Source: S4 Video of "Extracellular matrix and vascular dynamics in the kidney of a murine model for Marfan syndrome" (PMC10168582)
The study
The authors examine kidney tissue, its extracellular matrix and its blood flow in 6-month-old male C57Bl/6 mice, comparing wild-type animals with heterozygous mgΔlpn mice. In mgΔlpn, exons 19-24 of the fibrillin-1 gene (Fbn1) are replaced by a neomycin resistance cassette; the mice are a dominant-negative model of Marfan syndrome, a connective tissue disease.

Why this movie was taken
It is the Marfan-model recording of the kidney cortical microcirculation, filmed in vivo; a separate movie shows the wild type. A Sidestream Dark-Field video microscope was used, which the paper says images to about 500 µm below the tissue surface. There is no fluorescent marker: the image is greyscale, and in this method blood-filled vessels generally look dark because haemoglobin absorbs the light. Single panel, 640 by 480 pixels, 161 frames. Frame interval and scale are not given, and no clock or scale bar is visible in the frames provided. The authors used such recordings to measure vessel density by diameter and blood velocity in vessels about 4 to 15 µm wide.

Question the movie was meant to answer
How are small vessels distributed in the kidney cortex of this mouse, and how does blood move through them?

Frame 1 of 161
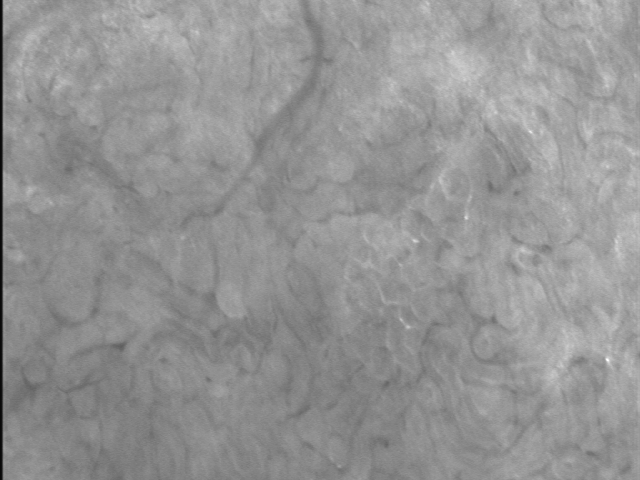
The outer renal cortex of a living Marfan-model mouse is a packed bed of convoluted tubules wrapped in capillaries. Tubules, mostly proximal at this depth, probably form the pale, rounded and looping bands, while haemoglobin darkens the narrow vessels that follow their outlines, including one curving around a small round profile that may be a tubule cut across or turning. In the kidney generally, blood leaves the glomeruli through efferent arterioles and enters these peritubular capillaries, which take up the fluid and solutes the tubules reabsorb and supply oxygen for that transport, then drain into cortical veins.

One much wider vessel crosses the bed, narrowing toward its inner end and carrying short side branches. It is probably a superficial collecting venule, but only flow direction could separate it from an arteriole.

Fibrillin-1 forms microfibrils that support elastic fibres and matrix in vessel walls, so the experiment asks whether the mutant protein alters vessel density or blood velocity. At this moment the vessels hold blood, but capillary filling looks uneven: some segments are distinct and others faint, which could reflect differences in depth or focus as much as perfusion. A single frame cannot show whether the blood is moving, or whether this pattern differs from wild type.

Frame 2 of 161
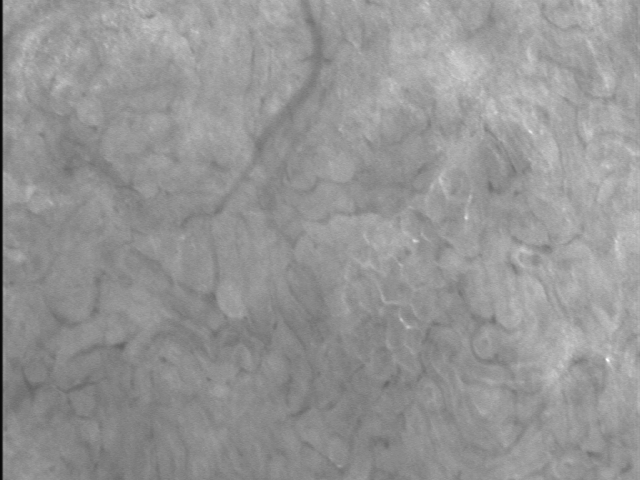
The cortical bed keeps its architecture over this single-frame step: the tubule outlines, the capillaries between them and the wide vessel hold their courses, and the wide vessel keeps its calibre. That is expected, since tissue remodelling, and usually vasomotor adjustment too, is far slower than the passage of red cells.

Red cells are unevenly shared at the junction above the small round tubule profile. A thin branch that leaves it and runs up between pale tubules is faint along much of its length, so it probably holds mostly plasma, while the arm curving away from the same junction on the other side carries a dark column. In capillaries generally, cells divide unequally at branch points, so one path can run nearly empty of them while its neighbour stays loaded.

The short side branches of the wide vessel look slightly fainter, but by no more than the flicker between frames. One step is too short to give flow direction or speed, or to say whether the wide vessel is a venule.

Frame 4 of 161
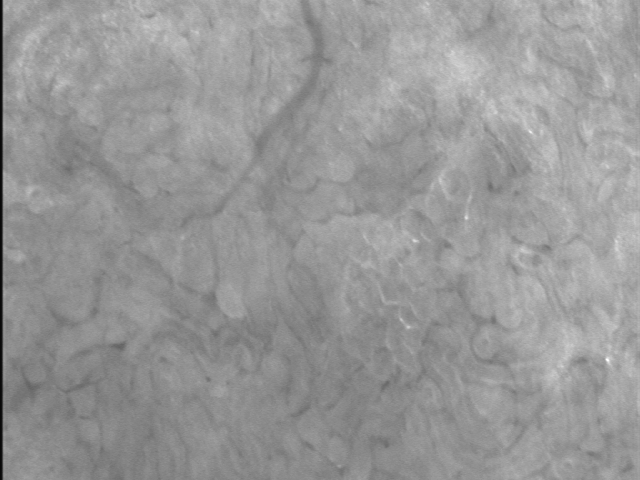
Blood is moving in the thin branch above the small round tubule profile: over these frames the front of darker blood behind its pale stretch edges away from the junction, up along the tubule. This suggests flow from the junction into the branch, with a plasma-rich gap being pushed ahead of returning red cells. The arm on the other side of the junction stays dark, so the cells reaching the branch point are still mostly taking that path.

Elsewhere the cortical circulation keeps the same blood-filled paths. The short side branches of the wide vessel, and the slender vessel that runs from near its inner end along a pale tubule to a dark junction, vary only within the flicker between frames, so their small contrast changes say nothing secure about filling.

The steady wide vessel fits a column of blood dense enough to hide individual cells. Its unchanged outline does not mean stopped flow, and its direction remains unknown.

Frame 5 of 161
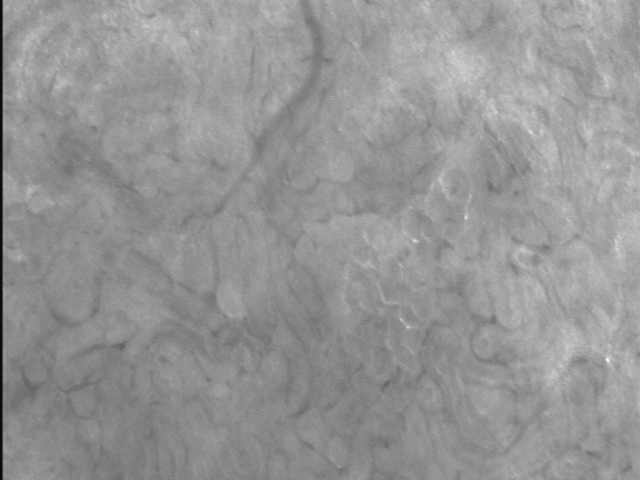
Red cells are entering the thin branch above the small round tubule profile. This vessel, which borders the neighbouring pale tubules, becomes more distinct from the junction upward as the pale plasma stretch retreats toward its far end. The tubules around it do not move, so arriving haemoglobin explains the darkening better than a change in focal depth. The opposite arm of the junction is still dark, so cells are now beginning to use both paths.

The vessel hugging the small round profile carries a continuous dark column of blood from the junction around the curve. A faint ring at the profile's centre could be a lumen, which would fit a tubule cut across, its outer wall lying against the capillary that supplies it and takes up what it reabsorbs. Flow can be given a direction only in the refilling branch, where it runs away from the junction; in the curved vessel no single gap or train can be followed.

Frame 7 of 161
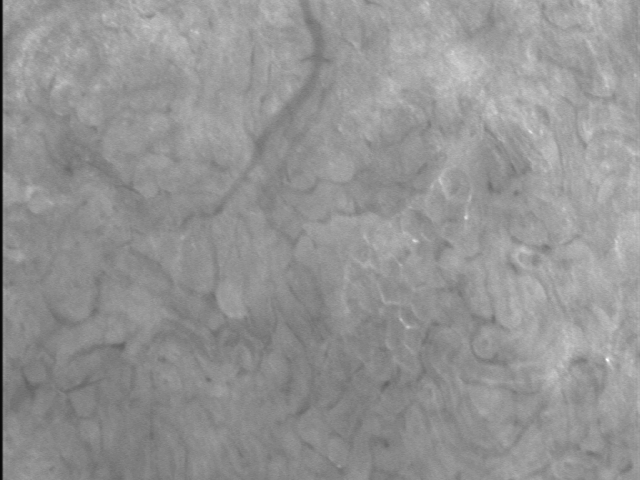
Red cells have been redistributed at the junction above the small round tubule profile. The thin branch running up between the pale tubules, nearly clear two or three frames ago, now carries a dark column along its length, while the arm leaving the other side of the junction has become paler. The pale stretch has been carried away from the junction, over about three widths of the wide vessel since the recording began, so blood in this branch flows away from the junction.

Opposite changes in two vessels that share one branch point, with the tubules around them still, cannot come from a uniform focus shift. In capillary networks generally, cells divide unequally at branch points, and the split can change from moment to moment with small differences in flow. This lets neighbouring tubule walls receive different amounts of haemoglobin, and so of oxygen, for short periods.

The capillary around the curve of the profile and the segment below it change no more than the usual flicker. The wide vessel remains steady, and nothing yet separates this pattern from wild type.

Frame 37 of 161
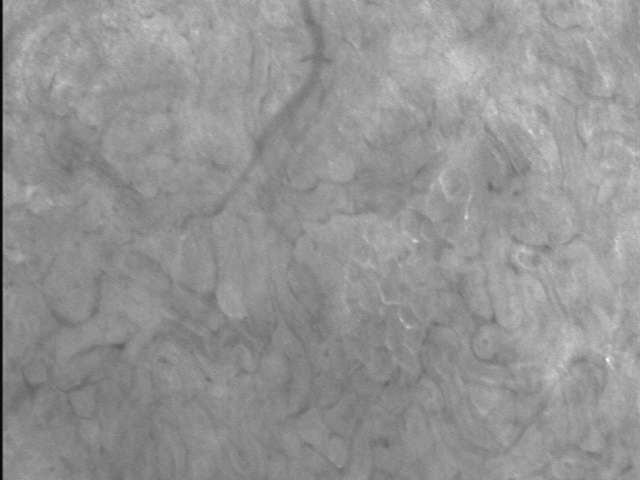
Individual packets of blood now cross the field through vessels that hold still. A thin capillary that crosses the course of the wide vessel carries a pale stretch followed by an unusually dark one, taking about 14 frames (roughly 14 to 27) to cover some ten widths of the wide vessel. A plasma-rich gap with red cells packed behind it is the pattern expected when a white cell moves slowly through a narrow capillary and holds up the red cells. Leukocytes do appear as gaps in capillary blood columns [PMC7763965], so that is the probable cause here, although the cell itself cannot be identified.

At the junction above the small round tubule profile, the thin branch stays filled and its opposite arm stays paler, so the new sharing of red cells persists. The curve around the profile remains dark.

Beneath the rounded, vessel-rich profile beside the bright patch, the tissue pales gradually, which could mean fewer red cells there. The whole field also brightens slowly and darkens quickly about every six frames. Pulsing blood volume could do this, but so could the light source. The wide vessel keeps its calibre.

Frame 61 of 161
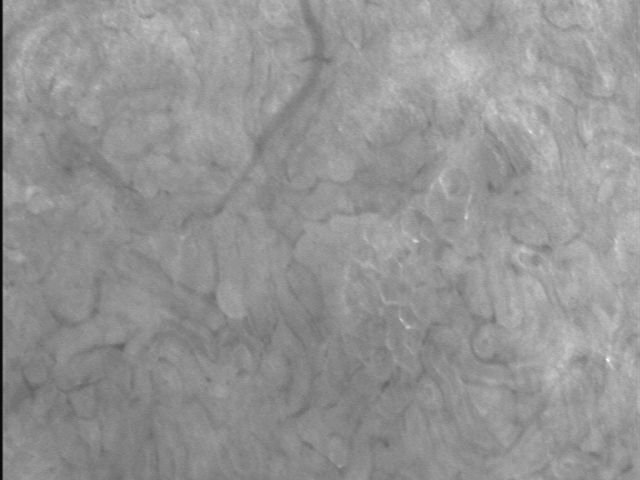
A rounded, vessel-rich profile beside the bright patch loses darkness in this interval and does not regain it. The change starts near frame 37, is largely complete by about frame 50, and picks out looping lines inside the profile, while tissue a short way to either side hardly alters. The region beneath it had begun to pale earlier. A fall in red-cell content through a connected group of vessels would explain this, perhaps because cells were diverted upstream. The loops and round outline might even be a superficial glomerulus, although in adult C57BL/6N mice even the shallowest glomeruli usually lie about 120 µm or more down [PMC3549997]. A bright spot at its edge also shifts slightly, so local displacement of the tissue remains possible.

Meanwhile a capillary far across the cortex, pale at the start, fills with a dark column over about frames 30 to 45. Filling therefore changes in both directions, vessel by vessel. In the thin capillary that crosses the wide vessel, another pale packet appears near frame 58.

The wide vessel keeps its calibre, and the curve around the small round tubule profile stays dark. Peritubular capillaries have no smooth muscle, so such changes are probably set at arterioles or by how cells divide at branch points.

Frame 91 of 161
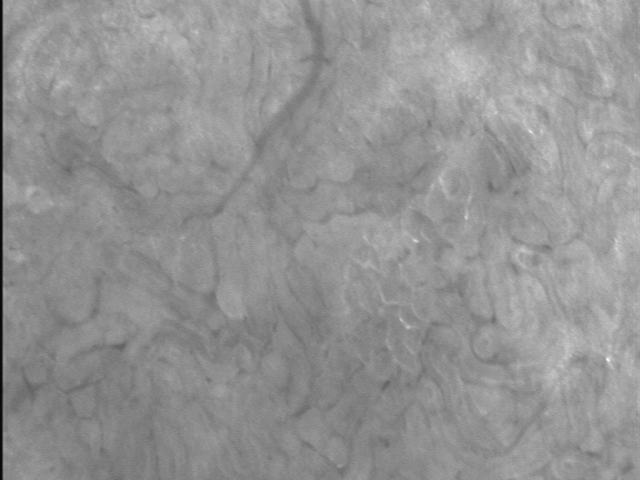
Packets of blood follow one another through the thin capillary that crosses the wide vessel. Three pale gaps, each with darker blood behind it, travel the same way as the first between about frames 58 and 90, each covering roughly ten widths of the wide vessel in about 15 frames. The repeated gap-and-train pattern fits several white cells, or clumps of slow cells, passing through a narrow path; clear intervals before and after show the capillary then returns to a uniform column.

In other capillaries red-cell trains stream steadily. One across the cortex shows closely spaced dark and pale bands moving in a single direction throughout, at about half a wide-vessel width per frame. Speed therefore differs among capillaries, as expected when each has its own length, diameter and pressure drop.

The two thin lines beside the neighbouring tubule, probably capillaries along its wall, do not change beyond noise. The rounded profile beside the bright patch stays pale, and the wide vessel keeps its calibre to within a few per cent. Direction and relative speed are now visible in some capillaries, but without scale or frame interval no absolute velocity, or fibrillin-1 effect, can be stated.

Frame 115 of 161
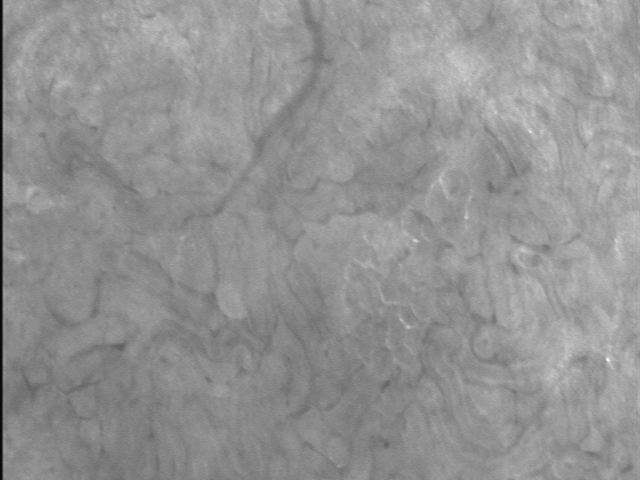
Red cells leave one capillary segment while the tissue around it stays still. A front of paler blood enters a short segment between tubules, just past the wide vessel's inner end, near frame 88 and takes about ten frames to pass along it. The segment then stays pale to the present frame. Its junction with neighbouring vessels remains dark, so cells are probably being skimmed into those branches while plasma continues through this one. The front's steady advance along the vessel is hard to explain by focus.

The capillary running along the edge of the bright polygonal mesh shows a similar shift. A pale packet moves along it at about frames 85 to 98, and part of its course becomes lastingly paler soon after. Filling is thus being reallocated at several points in the bed, while most routes stay perfused.

The curve around the small round tubule profile shows no paling beyond flicker, although the segment just below it is slightly darker at this moment. The wide vessel is unchanged. Because a segment can empty of cells and become faint, any single frame probably misses some perfused capillaries, which matters for comparing vessel density with wild type.

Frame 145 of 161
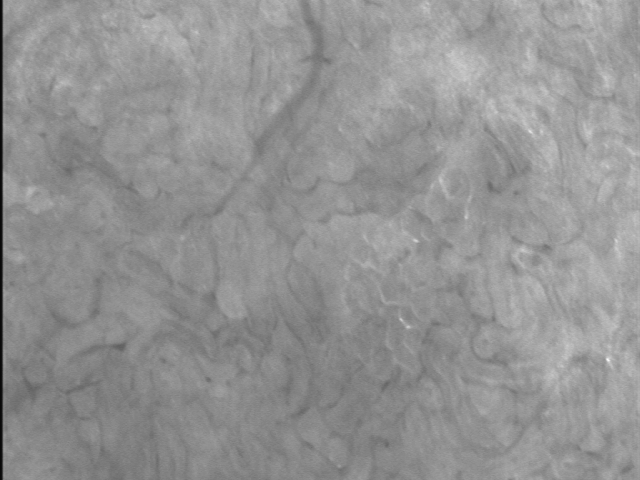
Red cells are switched between two paths again at the junction above the small round tubule profile. From about frame 128 the thin branch running up between the pale tubules loses its dark column while the arm leaving the other side of the junction darkens; the branch fills again by about frame 143, although the arm remains darker than before the switch. The pale stretch travels up the branch, away from the junction, as the one at the start of the recording did, so flow there keeps its direction.

These opposite changes at one branch point, with the tubule walls unmoved, make a changing division of red cells the likeliest cause. A slow or large cell lodged briefly at the branch mouth could screen red cells from it while plasma still passes, but no such cell is resolved.

The short segment past the wide vessel's inner end stays pale, so that loss of cells has outlasted this interval, and the rounded profile beside the bright patch also stays pale. The curve around the small round profile remains dark, and the capillary arching under a rounded tubule nearby varies only within flicker. The wide vessel keeps its calibre; its own flow direction is still hidden.

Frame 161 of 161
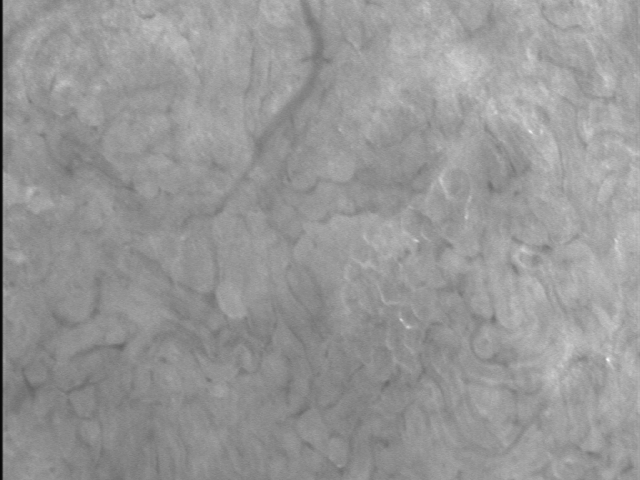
The cortical microcirculation ends the recording with blood still moving and red cells still being shared out unevenly. A second pale stretch ran up the thin branch above the small round tubule profile between about frames 147 and 157, away from the junction, and the branch has since refilled. In the thin capillary that crosses the wide vessel, another gap-and-train packet appears near frame 153 and is still crossing, in the same direction as the earlier ones.

Some segments have not recovered. The short segment past the wide vessel's inner end and the rounded profile beside the bright patch remain pale, so their contents or position have changed for the rest of the movie. The capillary around the small round tubule profile is slightly paler along its lower curve in this last frame, a brief change that could be a passing gap or noise. The wide vessel ends at the calibre it began with.

The lasting result is a stable map of vessels with shifting contents: one wide vessel and a layered capillary bed shaped by the tubules, where plasma gaps and red-cell trains travel at different rates. Absolute velocity, the wide vessel's direction and any effect of mutant fibrillin-1 need scale, frame interval and comparison with wild type.

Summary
In the living outer cortex of this Marfan-model kidney, capillaries wrap packed, probably proximal, tubules. In kidneys generally, these peritubular capillaries receive blood from efferent arterioles, supply oxygen for transport, take up reabsorbed fluid and drain into veins. One wider vessel, probably a venule, crosses the bed and keeps its calibre and side branches from frame 1 to 161.

The vessel routes hold still while their contents change. Pale gaps followed by packed red cells cross a thin capillary beside the wide vessel (about frames 14–27, 58–90 and from 153), probably led by white cells. At the junction above the small round tubule profile, red cells switch between two branches: one is nearly clear at frames 1–5, filled by 7, and clear again at about 128–139 and 147–155, while the opposite arm tends to change the other way. A short segment past the wide vessel's inner end loses its red cells at about frames 88–99 and stays pale. A rounded, vessel-rich profile beside the bright patch pales from about frame 37 to 50 and also stays pale.

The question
The movie answers this partly. Small vessels form a dense, layered network whose paths follow tubule outlines, with one obvious wider vessel among them. Blood moves through it as uneven trains: where flow along a capillary can be followed, plasma gaps and red cells travel in a consistent direction, at rates from about a tenth to one wide-vessel width per frame. In rat renal cortex, similar recordings have been used to measure blood velocity from the passage of white cells among red cells [PMC4056525]. Without scale or frame interval, these rates cannot be turned into velocities. Flow in the wide vessel is not resolved, and single frames miss segments that briefly hold few cells. No Marfan effect can be judged from this one recording.

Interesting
First, red cells are rerouted at branch points over a few frames, with tubules unmoved. I am confident of the opposite contrast changes and of the gaps moving along the branch, less so of the cause, which could be a small change in flow split or a slow cell at the branch mouth. Labelled red cells, white cells and plasma would decide.

Second, the rounded profile's lasting paling could be loss of red cells from a tuft of vessels, possibly a superficial glomerulus, or a small local shift of the tissue, since a bright spot at its edge moves slightly. I am confident of the change and have low confidence in its cause. Labelled plasma and red cells imaged at several depths would separate these. A cycle of about six frames in overall brightness might be the pulse: in one capillary red cells ran faster in its darker phase, but not in a second. A simultaneous electrocardiogram would test that against a flickering light source.

Third, a bright polygonal mesh persists in the central cortex in frames 1–161. It could be capsular matrix, mesothelial borders or interstitium, and so relevant to fibrillin-1, but surface reflection is a serious alternative. Second-harmonic imaging of collagen with fibrillin-1 and cell-border staining could identify it.

Fourth, short branches meet the wide vessel on opposite sides at almost the same point. They could be capillaries draining into a venule, branches of an arteriole, or one thin vessel crossing it, as another capillary nearby does. A line scan of flow direction and smooth-muscle actin staining would decide.

